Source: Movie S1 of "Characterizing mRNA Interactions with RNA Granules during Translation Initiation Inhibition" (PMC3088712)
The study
The authors deliver fluorescent RNA-binding probes (MTRIPs) into living human epithelial cell lines to see where native mRNA is in the cytoplasm, and how this relates to stress granules, p-bodies and the RNA exosome when translation initiation is inhibited.

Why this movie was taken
It is the live-imaging part, testing whether the probes can follow native β-actin mRNA granules under oxidative stress. It shows a U2OS cell after exposure to sodium arsenite (0.5 mM is the study's usual dose). Bright spots are β-actin mRNA granules, labelled by six probes (four against the coding region, two against the 3′UTR; Cy3B dye in the methods) delivered by streptolysin-O permeabilization. The caption calls them red; the frames shown are greyscale. Single panel, widefield, 63× objective, 37°C, 1 time point per second; probably a single optical plane. The file has 73 frames. No clock or scale bar is visible; time since arsenite addition is not stated.

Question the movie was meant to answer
How do individual β-actin mRNA granules behave over seconds after arsenite exposure, and does this depend on where they are in the cell?

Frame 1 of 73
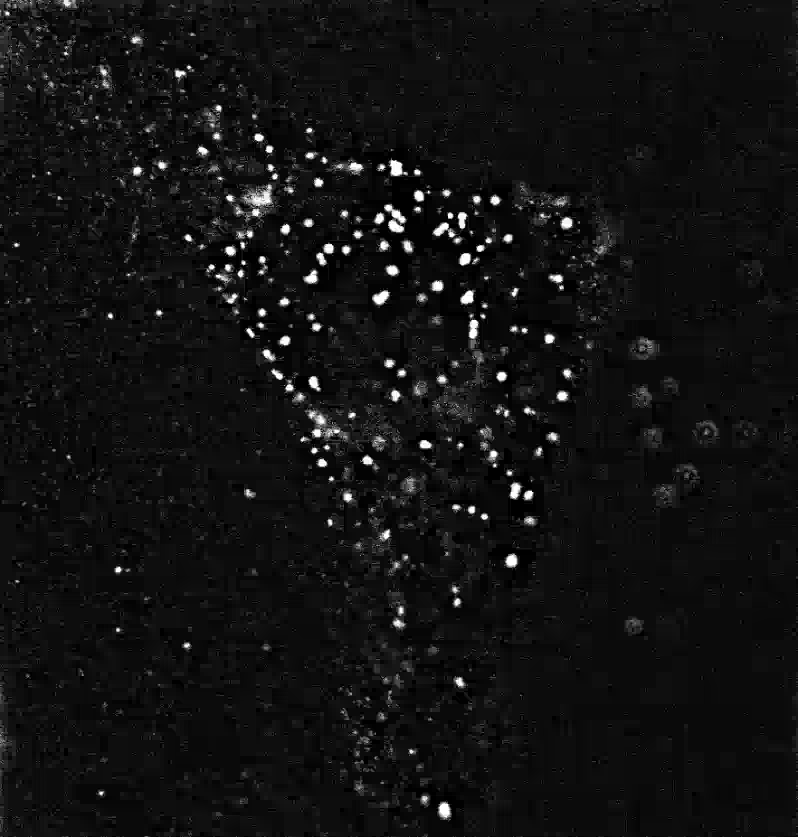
In this U2OS cell, β-actin mRNA is packaged with proteins into cytoplasmic particles that are normally translated, stored or moved. In other cells, the 3′UTR zipcode binds ZBP1, and motors can carry such particles along the cytoskeleton toward growing edges; between runs they diffuse or are held in place. Six probes binding along each transcript concentrate enough dye to make single particles stand out from unbound probe. Arsenite is known to activate the kinase HRI, which phosphorylates eIF2α and stalls initiation. Ribosomes then run off, and some released mRNA gathers with proteins in stress granules. The movie asks whether stressed mRNA particles stay mobile, and whether mobility depends on location.

At this moment, the cell holds roughly a hundred or more separate granules, so its labelled β-actin mRNA has not collapsed into a few large bodies. They crowd one side of the cell body, line its margins and extend sparsely into a tapering process. A central zone with fewer sharp granules is probably the nucleus, though no nuclear marker confirms it. Larger or touching spots could be several mRNAs together, or mRNA in stress granules, which are unmarked here; hazy patches and rings are probably out-of-focus probe. One frame cannot reveal movement.

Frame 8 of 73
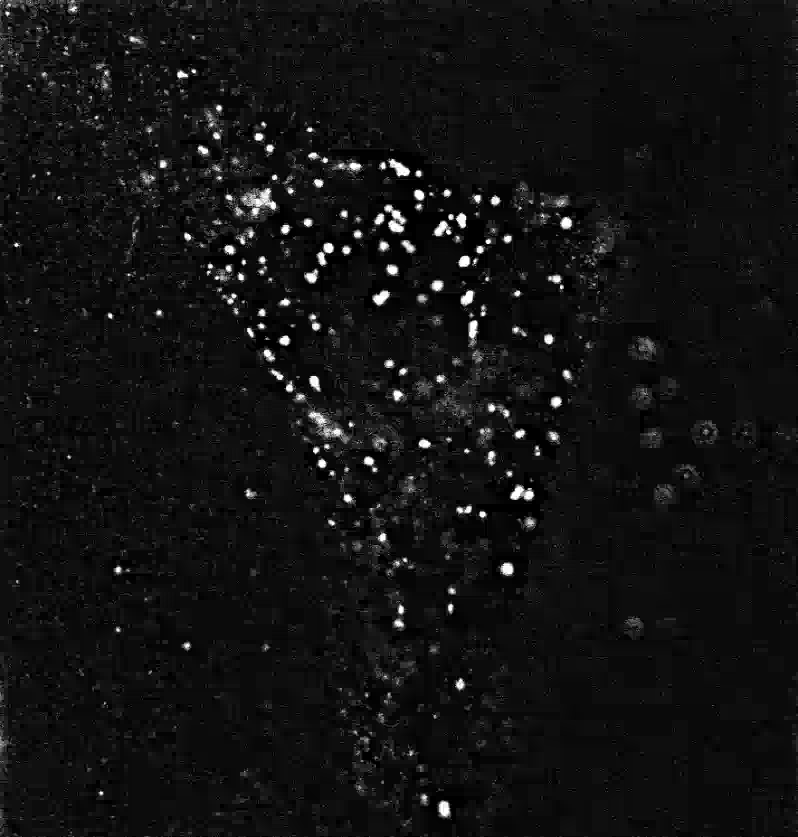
Over about seven seconds, this stressed cell holds most of its β-actin mRNA granules in place while a minority travel. In the crowded region, granules near the presumed nucleus and along the margins keep nearly the same spacing, so they are probably held by cytoskeleton, organelles or dense cytoplasm; free diffusion should have scattered them.

On the less crowded side, between the presumed nucleus and the process, one granule shifts progressively toward the process by a few of its own diameters. A large granule near the process base moves slightly the same way, and smaller neighbours rearrange. Spots outside the cell stay fixed, which argues against stage drift. Motor-driven transport could explain the longest path, but local cytoplasmic flow would also carry neighbours in a shared direction.

Arsenite has therefore not immobilized all the mRNA, and location seems to matter. Some granules draw closer, but none clearly fuses; those that fade may have left focus.

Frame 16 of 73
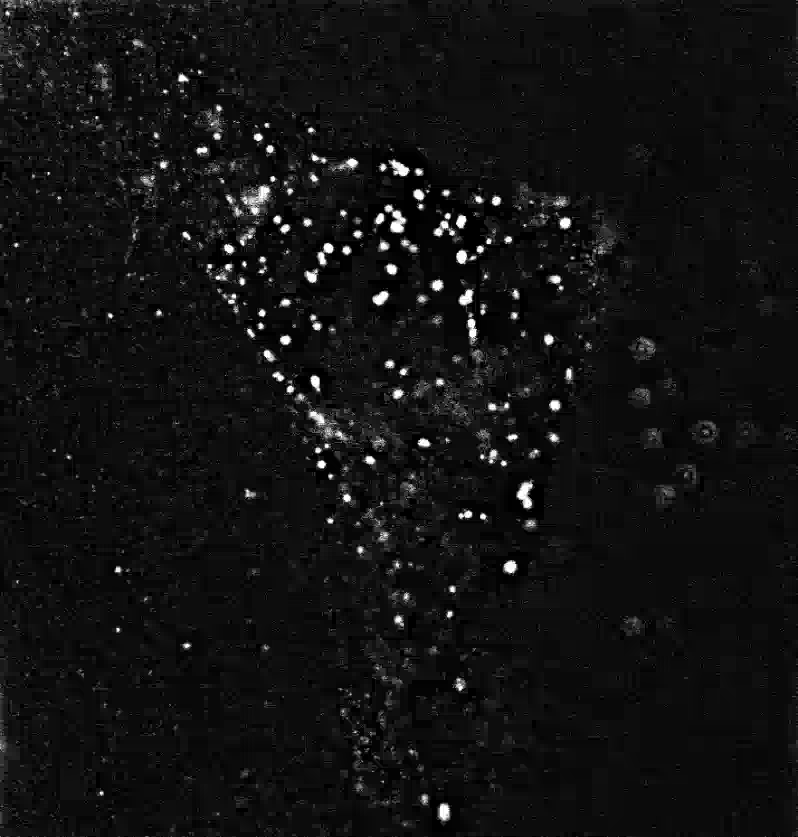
Over these eight seconds, the stressed cell again holds most of its β-actin mRNA granules in place, but one breaks away at the outer flank of the crowded region. It separates from a hazy patch there and travels about one and a half to two of its own diameters toward a large stationary granule. Progress in one direction beside a still neighbour fits directed transport better than free diffusion, though no track is labelled.

In a cluster near the margin, on the process side of the presumed nucleus, two granules lying side by side draw into a compact clump within a few seconds, then form an elongated stack of touching lobes. The lobes remain distinguishable, so this looks like docking rather than fusion. It could be the start of stress granule assembly, but without a marker that is a guess, and overlap at different depths could look similar. Near this cluster a small granule sets off toward the presumed nucleus in the last three seconds.

The large granule near the process base edges back by about a third of its diameter; one small reversal cannot yet separate confined wandering from slow, interrupted transport. A short line of granules beside the presumed nucleus persists, perhaps aligned along a cytoskeletal fibre.

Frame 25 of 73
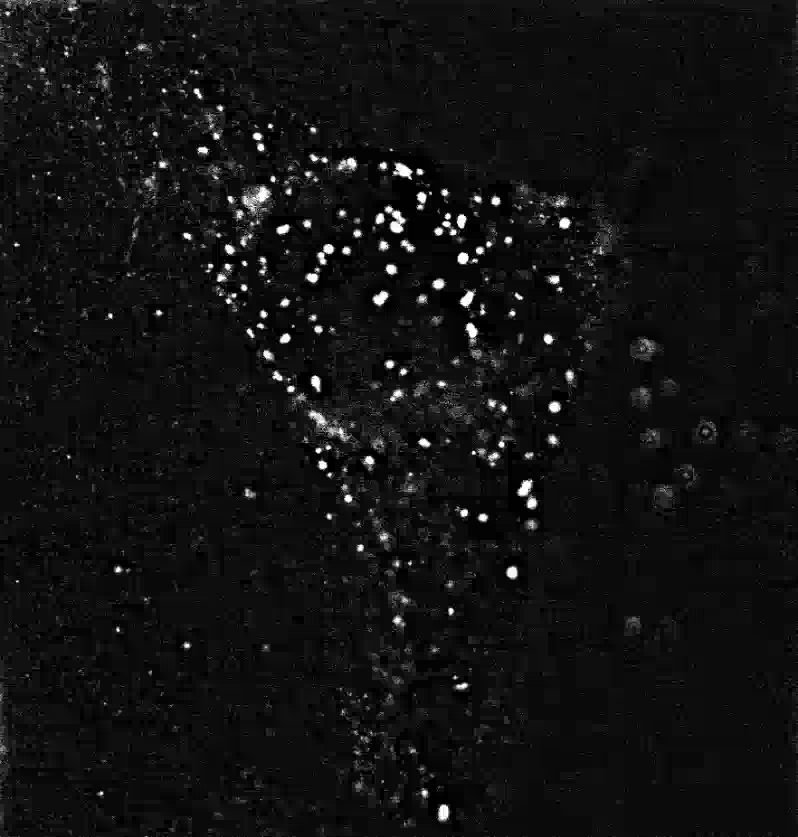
The stressed cell still moves some β-actin mRNA granules persistently. Between the margin cluster and the presumed nucleus, a small granule moves about three of its own diameters away from the process in nine seconds. It touches a small knot of granules for two or three seconds, then continues on the far side while its neighbours largely stay put. Directional progress past stationary neighbours fits motor-driven transport better than diffusion or bulk flow; no filament is labelled, and a swap of identity within the knot cannot be excluded.

At the flank of the crowded region, the granule that left the hazy patch reaches the large stationary granule within the first two seconds. They then stay together as a two-lobed body. In the margin cluster the opposite happens: the stacked lobes part and a distinct granule separates from the larger body. Contact between stressed mRNA granules can therefore hold or release, and contact alone does not show stress granule assembly.

Beside the presumed nucleus, the short line of granules shortens into a compact elongated body. The granules may be sliding together along a fibre, or some may have left focus. The large granule near the process base moves toward the process again, by about half its diameter, while most of the crowded region keeps its spacing.

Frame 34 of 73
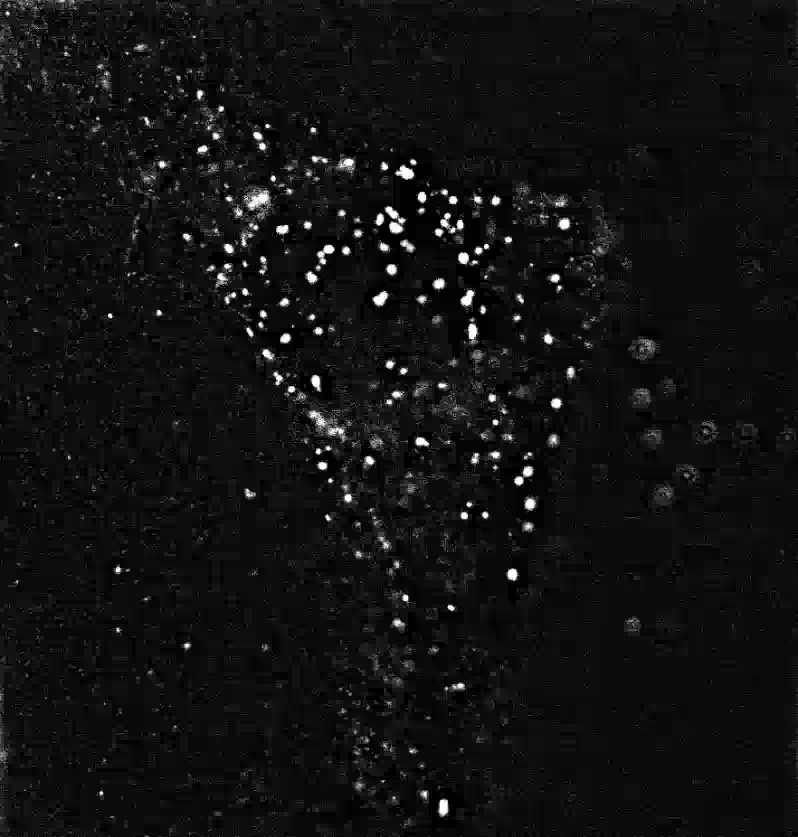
The stressed cell moves β-actin mRNA on both sides of the presumed nucleus. On the process side, the small travelling granule keeps going away from the process for another three to four of its diameters in nine seconds, passing neighbours that do not follow. Such a long one-way path strengthens the case for motor transport and weakens the case for flow.

The crowded region is not wholly still either. An elongated granule beside a knot of small ones splits within two or three seconds. One half stays while the other moves outward by more than two of its diameters toward another granule. The elongated granule was therefore probably two mRNA particles in close contact. The knot itself changes arrangement without dispersing, which suggests room to move inside a confining pocket.

The margin cluster does something similar: the elongated body remaining there divides into two granules within about four seconds. Both end up farther from the process than the parent body was, while the two granules below them hardly move. Local motor pulls or shifting cytoplasm could part them, and overlap in depth could mimic contact. Most other crowded-region granules stay put, so mobility varies over short distances as well as between broad regions.

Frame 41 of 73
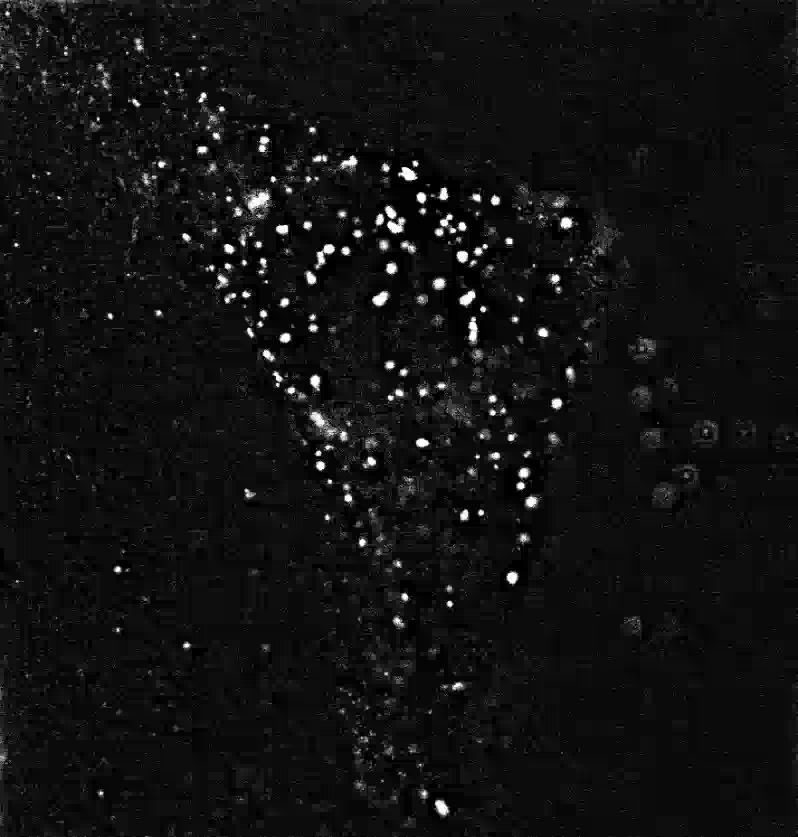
The cell's β-actin mRNA granules continue to make and break contacts on a timescale of seconds. At the outer edge of the crowded region, the granule that split from its partner reaches its neighbour within about three seconds and stays attached as a two-lobed body. In the margin cluster, by contrast, the two granules released earlier touch again within about two seconds, then resolve into separate spots, now stacked rather than oblique. The lobes stay visible in both places, so these look like contacts between separate particles rather than fusion. The lowest granule near this cluster moves toward the process by about one and a half diameters in four seconds, then stops.

On the process side of the presumed nucleus, the small travelling granule slows and halts close to a stationary granule, as if it has reached a tether or the end of a track. Beyond it, one peripheral granule holds still for several seconds, then shifts inward by about its own diameter over the last three. That pause-then-move pattern could mark engagement by a motor, or release from a tether, but the step is too short to decide.

Beside the presumed nucleus, the compact elongated body shows a separate bead at one end, so some of its earlier shortening was probably close packing. Most of the crowded region again stays put.

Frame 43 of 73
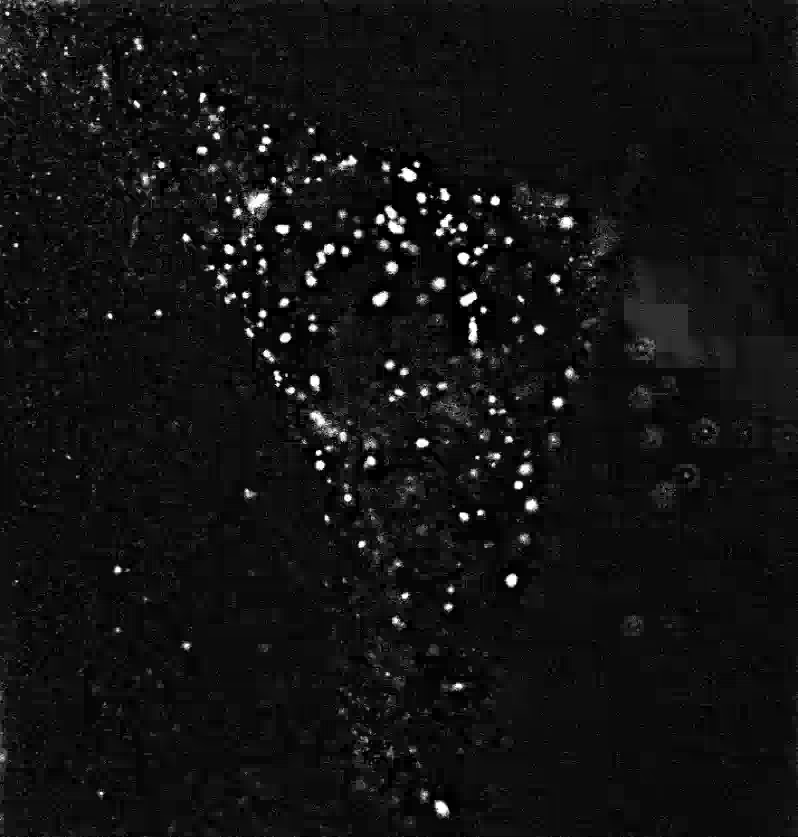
The stressed cell keeps the same mix of mobility over these two seconds: most β-actin mRNA granules hold their spacing while a few make small moves. The peripheral granule that had paused and then started inward continues the same way, by roughly half its own diameter over the two one-second steps. That continued direction slightly favours motor engagement over a single release from a tether, but the path is still short enough for confined diffusion or local flow.

In the margin cluster, the stacked pair parts a little further, and the granule just below the pair and the large one near the process base shift slightly toward the process. The lowest granule, between these two, does not move, so the shifts are not a flow carrying all of them. They are smaller than a granule and fit jostling within a pocket. The elongated body beside the presumed nucleus stays compact, with its lobes less distinct, but nothing shows that they have fused. The blocky haze outside the cell is a compression artefact, not leaking probe.

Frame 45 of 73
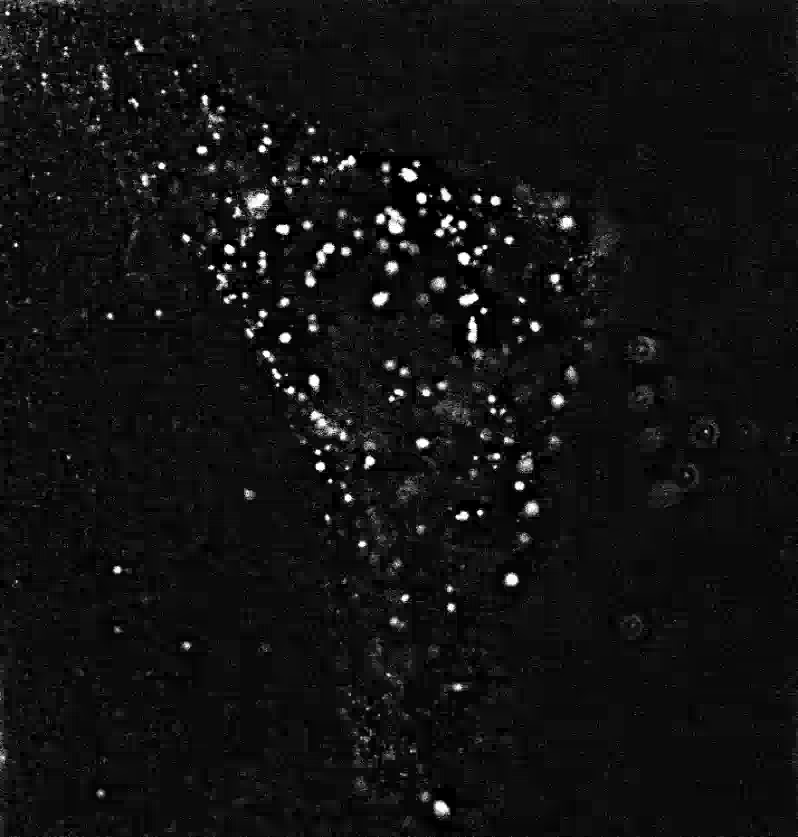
The stressed cell keeps most of its β-actin mRNA granules in place, and the few that move continue what they were already doing. The peripheral granule advances inward again, by about half its diameter over two seconds, while its small neighbour barely moves. The repeated direction adds to the case for motor-driven transport and makes local flow less likely, although the path remains short.

In the margin cluster, the upper granule of the stacked pair edges away from the process by about half its diameter while its partner stays nearly still, so the pair is parting sideways. The upper granule also dims and broadens, but so do the granule below the pair and several granules in the crowded region and along the margin. A slow focal drift therefore explains the blur better than that granule moving in depth. The granule below the pair shifts slightly toward the process in the first second, then stops, as a confined particle would. These unequal movements point to granules jostling separately within the cluster. The elongated body beside the presumed nucleus persists, with no sign of fusion or dispersal.

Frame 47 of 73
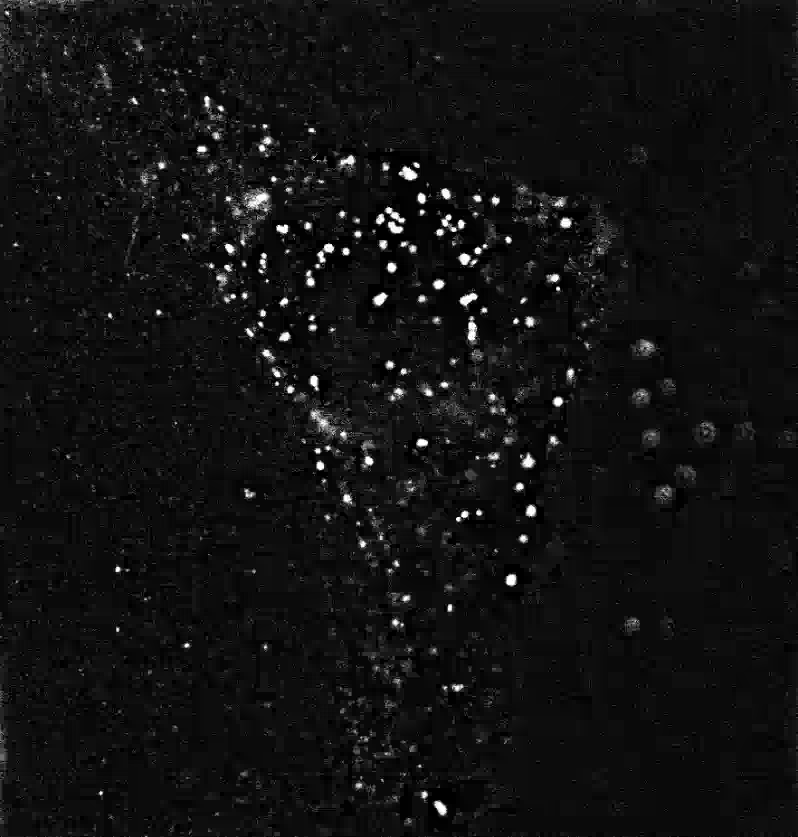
The cell's crowded β-actin mRNA granules sharpen while many along the opposite margin and outer periphery fade, with spacing largely preserved. Spots outside the cell also change from rings to discs, so the focal plane has shifted; the granules need not be dissolving or moving.

The new plane shows that the knot in the crowded region contains several distinct small granules, and the elongated body beside the presumed nucleus still has separate lobes. Both are therefore better explained by close-packed mRNA particles than by one merged body, though association with unmarked stress granules remains possible.

The peripheral granule continues inward by about three quarters of its diameter, toward a nearly stationary neighbour. A focus change alone should not move one granule this way, so this still fits motor transport. In the margin cluster, the upper granule is sharp and bright again in nearly the same place, so its dimming was probably focal drift; its sideways parting from its partner remains.

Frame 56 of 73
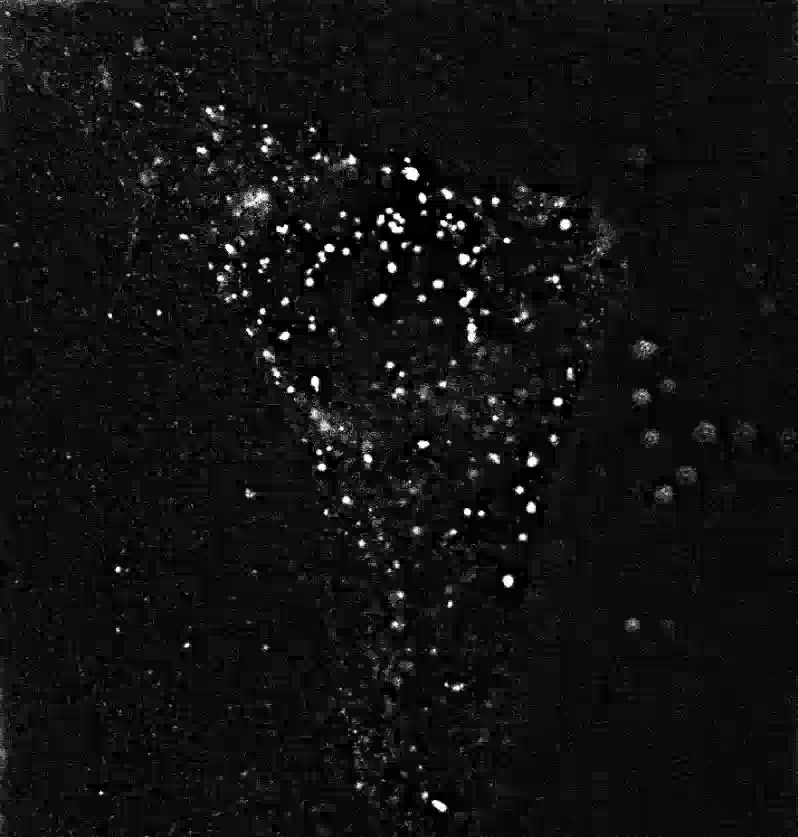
The stressed cell brings one inward β-actin mRNA run to an end while another granule sets off. The peripheral granule covers about one to one and a half more diameters in the first five seconds, dimming and blurring as it comes alongside its nearly stationary neighbour, then backs off by about half a diameter. Neighbours kept their focus, so it probably also moved in depth. The directed run still fits motor transport, and the stop fits release or tethering; the two granules stay distinguishable.

Near the process base, a small granule leaves a short row of granules and moves about two of its diameters toward the process while the rest of the row stays. In the crowded region, both knots of small granules keep their members, and the two-lobed bodies formed earlier stay attached. The beaded body beside the presumed nucleus also persists. In the margin cluster, granules shift by less than their own diameter.

On the margin side of the presumed nucleus, one granule blurs within a few seconds and stays blurred while nearby granules remain sharp. It has probably moved in depth on its own, though partial dispersal would look similar. Far along the process, an elongated granule turns in place, suggesting a tethered particle or pair.

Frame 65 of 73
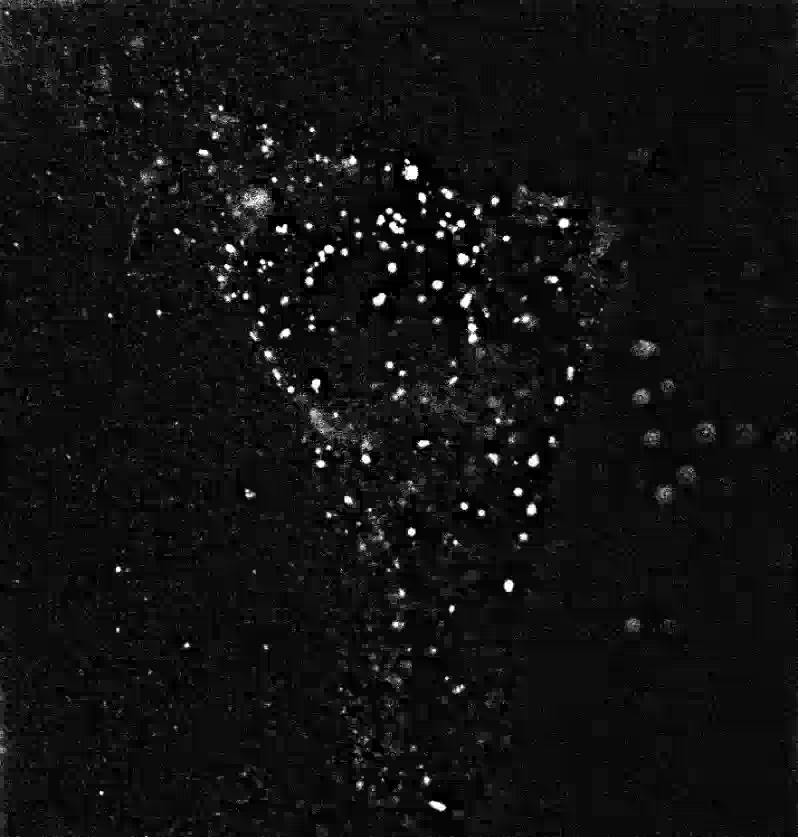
The stressed cell still keeps its β-actin mRNA mostly in separate, confined granules, but transport starts in the process. There, a small granule next to the elongated one sets off toward the cell body and covers about two and a half of its diameters in nine seconds, while the elongated granule stays where it is. A sustained one-way path beside a stationary neighbour fits motor-driven transport. Nearer the process base, the granule that left its row moves about two more diameters the opposite way, toward the process tip, then slows.

Near the process-facing edge of the presumed nucleus, one granule shifts sideways by roughly its own diameter in a few seconds, then stops. A short move and halt could be brief motor engagement or a hop between confining pockets. The peripheral granule's inward run does not resume; it edges slightly outward, as a tethered particle would.

Beside the presumed nucleus, the beaded body resolves into two distinct beads, which supports close-packed mRNA particles rather than one merged body, although a slight focus change could sharpen the gap. The knots in the crowded region keep their members, and the large granule near the process base moves toward the process by nearly half its diameter. Confinement still dominates, with no clear coalescence.

